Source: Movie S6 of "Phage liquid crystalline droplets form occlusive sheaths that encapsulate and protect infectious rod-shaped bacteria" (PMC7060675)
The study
The authors purify Pf4, a filamentous phage released by the rod-shaped bacterium P. aeruginosa. Mixed with a biopolymer such as sodium alginate, Pf4 forms spindle-shaped liquid crystalline droplets. They study these by cryo-EM and light microscopy and test how they relate to antibiotic tolerance.

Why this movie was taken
To follow living P. aeruginosa cells together with Pf4 droplets over time and learn about the state of the cells. Left panel: Pf4 labelled with the dye Alexa-488 (green), so green reports phage, not bacteria. Right panel: brightfield of the bacteria. The samples are on agar pads at room temperature. Images were taken every 10 min for 90 min (10 frames; time printed in the left panel). Scale bar 2 µm. The exact strain (PAO1 or its ΔPA0728 mutant, which lacks the Pf4 integrase) and the biopolymer are not stated for this movie; no antibiotic is mentioned.

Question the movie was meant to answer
What, if anything, happens to the bacteria and to the labelled Pf4 material over 90 min, and how do the two relate in position?

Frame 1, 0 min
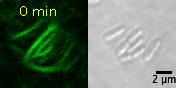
A small group of *P. aeruginosa* rods sits on the agar pad, packed side by side, with Pf4 phage gathered along their flanks and around the group. Each Pf4 virion is a stiff, negatively charged filament, known from other work to be only about 7 nm wide but up to about 4 µm long (PMC7619265), so single virions cannot be resolved here. Each labelled band must be many filaments together. In alginate, depletion attraction is known to push such filaments into parallel bundles, spindle-shaped droplets and against bacterial surfaces (PMC7619265). No specific receptor is needed, although binding to surface structures such as pili is not excluded.

Pf4 already outlines the central group: a strong band follows one flank and curves beneath it, and thinner bands run between neighbouring cells. The coat is uneven, one-sided on the separate rod next to the flank band and weak around the far rod on the opposite side. It is probably a partial sheath.

The rods look intact, up to about 3 µm long. The lowest rod, the far rod and the long rod beside the flank band already show a break near their middle, so some may be close to dividing or be sibling pairs. One frame cannot show that they are alive. Elongation and further division would, and would test whether the phage layer yields.

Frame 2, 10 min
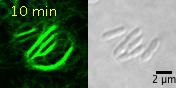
The Pf4 around the group now appears as dense, continuous, well-defined bundles, most clearly between the neighbouring cells and along the outer edge. The outer bundle now continues strongly around the far rod, where only faint phage was visible before and the signal has risen about fourfold, while its link to the flank bundle around the opposite end of the group has gained much less. This uneven change suggests that filaments were recruited or rearranged, probably because depletion attraction favours adding filaments side by side to an existing bundle. The phage image was blurred at 0 min and is sharp now, and the brightest bundles are saturated, so much of the overall gain may be focus, not new phage.

The rods stay intact, with no clear division or lysis, and the separate rod beside the flank bundle has turned by several degrees together with its phage band, an early sign that cell and coat move as one. Where bundles seem to overlap rods, a small, constant offset between the two panels, about 0.3 µm, is probably enough to explain it, so the spacing of the bundles still fits phage lying between and beside the cells.

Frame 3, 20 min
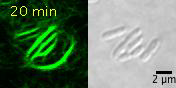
The rods are probably alive and growing slowly inside a Pf4 coat that adjusts around them. The long rod beside the flank bundle and the separate rod near it look slightly longer in brightfield, though by little more than the resolution limit. The break in the middle of the lowest rod, plain at 0 min, is still present but no clearer, so it shows two cells meeting end to end or a septum already there at the start, not a new division. At room temperature *P. aeruginosa* is known to grow more slowly than at body temperature (PMC6234860), so such small changes in 10 min are plausible.

The bundles keep their layout, but the innermost one now reaches further around a cell end, almost meeting its neighbour, and the outer one extends a little further. Filaments probably slid or joined sideways, lengthening the coat. The outer bundle follows the outer flank of the far rod, opposite the flank bundle, so that rod is enclosed within the coat too.

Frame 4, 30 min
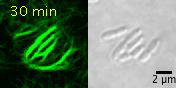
The two halves of the lowest rod are pivoting out of line, and Pf4 has appeared beside the break between them. The inner half now lies about 27 degrees off the outer half, against about 18 degrees at 0 min, and the innermost bundle has sent out a short new branch along the flank that this turn exposes. Cells that shift apart end to end open a cleft that filaments could fill, although the panels do not register exactly. The separate rod beyond the flank bundle looks slightly longer again, which favours slow growth. The far rod keeps the mid-body break it had at the start.

The coat is rearranging while the cells stay intact. The outer bundle has thinned and frayed, with one strand following the far rod and another running straight past its end. Filaments this stiff probably peel away from a sharp bend when cells move. Meanwhile the flank bundle again curls around a cell end toward the outer bundle, and the lower band by the separate rod has faded. The phage thus behaves as a movable sheath, not a fixed shell.

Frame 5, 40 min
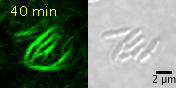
Division and growth now look like the best explanation for the changes in the rods. The two halves of the lowest rod are separated by a sharper break and slightly offset, and the far rod has a deep mid-cell constriction. Constriction at mid-cell is where an FtsZ-guided septum is known to form, though brightfield cannot show whether the daughters are fully sealed apart. The separate rod has lengthened from about 3 to 3.5 µm since the start, its inner end now close to the group. The long rod beside the flank bundle has begun to bend at its middle, its lower half turned about 7 degrees outward, which suggests that it too is now two cells joined end to end. Together these argue that the cells are metabolically active beside the phage.

The Pf4 coat stays in place but yields. The flank bundle bends with the long rod, turning about 10 degrees along its lower half, as if the growing cells were pushing it. Most bundles look dimmer and softer, which fits a focus shift better than lost phage. The branch near the lowest rod's break has dimmed more than the rest but is still faintly there, and the separate rod's lower band is visible again, so its earlier fading was not lasting.

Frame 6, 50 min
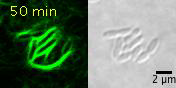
The long rod beside the flank bundle has evidently divided, and the bend seen at 40 min has become a sharp break. In brightfield the upper half keeps its old alignment while the lower one has swung further outward, to about 30 degrees off its sibling. Daughters elongating end to end in a confined group push against each other, so a weak joint at the septum probably gave way. The separate rod, longer again, shows a first slight notch on one flank near its middle. Both changes support living, dividing cells.

Pf4 has followed this movement: the flank bundle, gently bowed before, is now kinked at the new joint, with a short spur pointing inward, and a thinner strand follows the displaced daughter. The branch at the lowest rod's break is bright again and still lies along the flank of the turned inner half, so phage probably does enter clefts that open between cells. The outer bundle again forms a continuous arc around the far rod. Filaments seem to re-bundle against the new cell surfaces, although refocusing may add to their sharpness.

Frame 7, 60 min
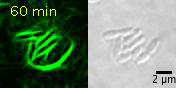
The Pf4 coat is now settling around the newly divided cells, while the separate rod prepares to divide. The daughter that swung outward holds its new angle, and the strand along its outer side is slightly stronger and more continuous, so phage borders it on both flanks. Beside it, the separate rod has reached about 4 µm, and the notch near its middle has deepened on the flank facing the group, probably a forming septum. It has gained a fuller pair of bundles, and its lower band now runs into the flank bundle at the joint, where the earlier link over the displaced daughter's end has largely opened. Filaments probably realign and merge sideways where cell surfaces lie close together, although the free end of the flank bundle has thinned, so some may be redistributed, or focus may differ.

The outer bundle has lengthened and curves further along the far rod's outer half. That rod's two halves are separated by a sharper break in brightfield, consistent with continuing division. The branch between the lowest rod's halves has persisted, which supports phage lying in the cleft there. No cell shows lysis.

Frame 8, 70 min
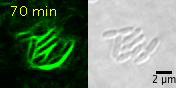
The separate rod has apparently become two cells, so division is continuing across the group. In brightfield its body, close to 4 µm long and notched on one flank at 60 min, now shows the break on both flanks, leaving two shorter rods end to end. The notch has deepened over about 20 min, as expected of a septum closing at mid-cell, although focus affects how clearly it shows.

Its Pf4 cover has changed with it: the upper band now runs mainly along the outer daughter and ends near the new joint, with little phage over the inner one. Stiff filaments probably lose their side-by-side contact where daughters shift out of line.

The branch between the lowest rod's halves has thickened and extends further, lying along the flank of the inner half, the best evidence so far that phage occupies this cleft. A faint second strand again borders the inner flank of the far rod's outer half, beginning to enclose it. The strand outside the displaced daughter has thinned again, so its gain at 60 min was not lasting.

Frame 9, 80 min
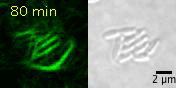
The packed cells reorganise more in these 10 min than in any earlier interval, and the phage turns with them. The middle rods swing about 6 degrees toward the line of the separate rod, and the bundles between them turn by about as much. The far rod's inner half, previously only about 14 degrees off its sibling, drops to lie almost flat, some 40 degrees off, and slides beneath the lowest rod's inner half, which tilts back into parallel with the stack. Elongating cells in a confined group probably push until end-to-end joints give way. In the stack, the long rod's upper half and its neighbour show new breaks near their middles, possibly the next septa.

The outer bundle has gained an elbow near the far rod's joint, and its tip hooks toward the outer daughter's end. The branch at the lowest rod's break is gone, leaving one smooth inner bundle. It lay along the inner half's turned flank, so that cell's realignment probably closed the cleft and merged the phage into the bundle, though blur may contribute.

The flank bundle is fainter and broken near the displaced daughter. The phage signal is blurrier overall, so a focus shift may explain much of this dimming. No lysis is evident.

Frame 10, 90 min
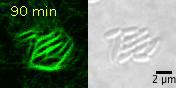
The Pf4 coat now reads as a set of compartments, with most rods lying in their own phage-lined space. Both halves of the far rod are bordered on both long sides: a thin strand has strengthened along the outer half's inner flank, a faint arc runs over the inner half, and a fine strand leads from the outer tip back toward the group. The cells' new arrangement probably opens flanks where free filaments bundle by depletion attraction. The bends at the joints suggest that these stiff bundles kink or meet at an angle there.

The flank bundle is continuous again along the displaced daughter's inner side, and two bands again border the separate rod's outer daughter. This quick return supports a focus shift as the main cause of the 80 min dimming, and sharper focus probably exaggerates the present gain. The strand outside the displaced daughter stays faint, however, so phage there has probably thinned since 60 min.

The separate rod's daughters have begun to buckle, the outer one tilting about 6 degrees with its bands, and the stack turns a little further. The mid-body breaks seen in the stack at 80 min persist. No cell lysed. Over 90 min, elongation and division show living cells growing within a remodelling phage sheath, although its closure above and below them remains unseen.

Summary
The *P. aeruginosa* rods grow and divide while Pf4 filaments, bundled along their surfaces, rearrange around them. At 0 min phage already outlines the packed group, weakly on the far side, and three rods already show mid-body breaks. By 20 min bundles lie between neighbours and around the far rod, though refocusing exaggerates the gain. The long rod bends at its middle by 40 min and its daughters have buckled apart by 50 min, the flank bundle kinking with them. The separate rod lengthens from about 3 to 4 µm in 60 min, is notched from 50 min and appears as two cells by 70 min. The largest rearrangement comes between 70 and 80 min: the middle rods turn together, one half of the far rod drops almost flat, and the bundles turn too. By 90 min phage borders most cells on both sides. Other work shows that depletion attraction in alginate holds stiff filaments together and against bacteria (PMC7619265), and that part of the Pf4 in a droplet is mobile and nearly half is not (PMC10730611). That fits a coat that slides and re-bundles yet keeps its plan, but the movie does not test this force.

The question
The movie answers partly. It shows clearly that the bacteria stay intact, elongate and divide. The best case is the separate rod: compare 0, 60 and 70 min. The long rod at 20 and 50 min supports it, though that rod may have been septated from the start. This is good evidence that the cells are alive. Pf4 stays beside the cells throughout and follows their new outlines, most clearly at 50, 80 and 90 min, so the two are closely associated and the phage does not prevent growth. Full encapsulation of *P. aeruginosa* by Pf4 is reported elsewhere (PMC10730611), but here closure above and below is unseen and the outermost daughters are only partly lined. Without phage-free cells, any slowing of growth cannot be judged, and antibiotic tolerance is not tested.

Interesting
1. Phage bundles bend or break sharply at division joints (50, 80 and 90 min). Growth forces may exceed the coat's cohesion, or separate bundles may meet there. The kink is fairly certain, its cause is not. Super-resolution imaging or cryo-electron tomography of dividing cells could decide.

2. A phage branch beside the lowest rod's break appears at 30 min, while the inner half is pivoting, is strong again at 50–70 min and is gone at 80 min, just when that half turns back into line. Filaments may enter clefts that moving cells open and be gathered into the next bundle when they close. Confidence is moderate for the match in timing and low for filling, since focus also changed at 80 min. Confocal z-stacks with a membrane dye would test it.

3. Daughters remain within a shared outer bundle while new flanks gain phage by 90 min, yet the strand outside the displaced daughter thins from 60 min. The coat may be passed on at division, helping to keep siblings together, and shared out again as cells move. Confidence is moderate for retention, low for recruitment of free filaments. Photobleaching one bundle, or adding a second-colour Pf4 midway, would separate old from new phage; diluting the polymer would test depletion.

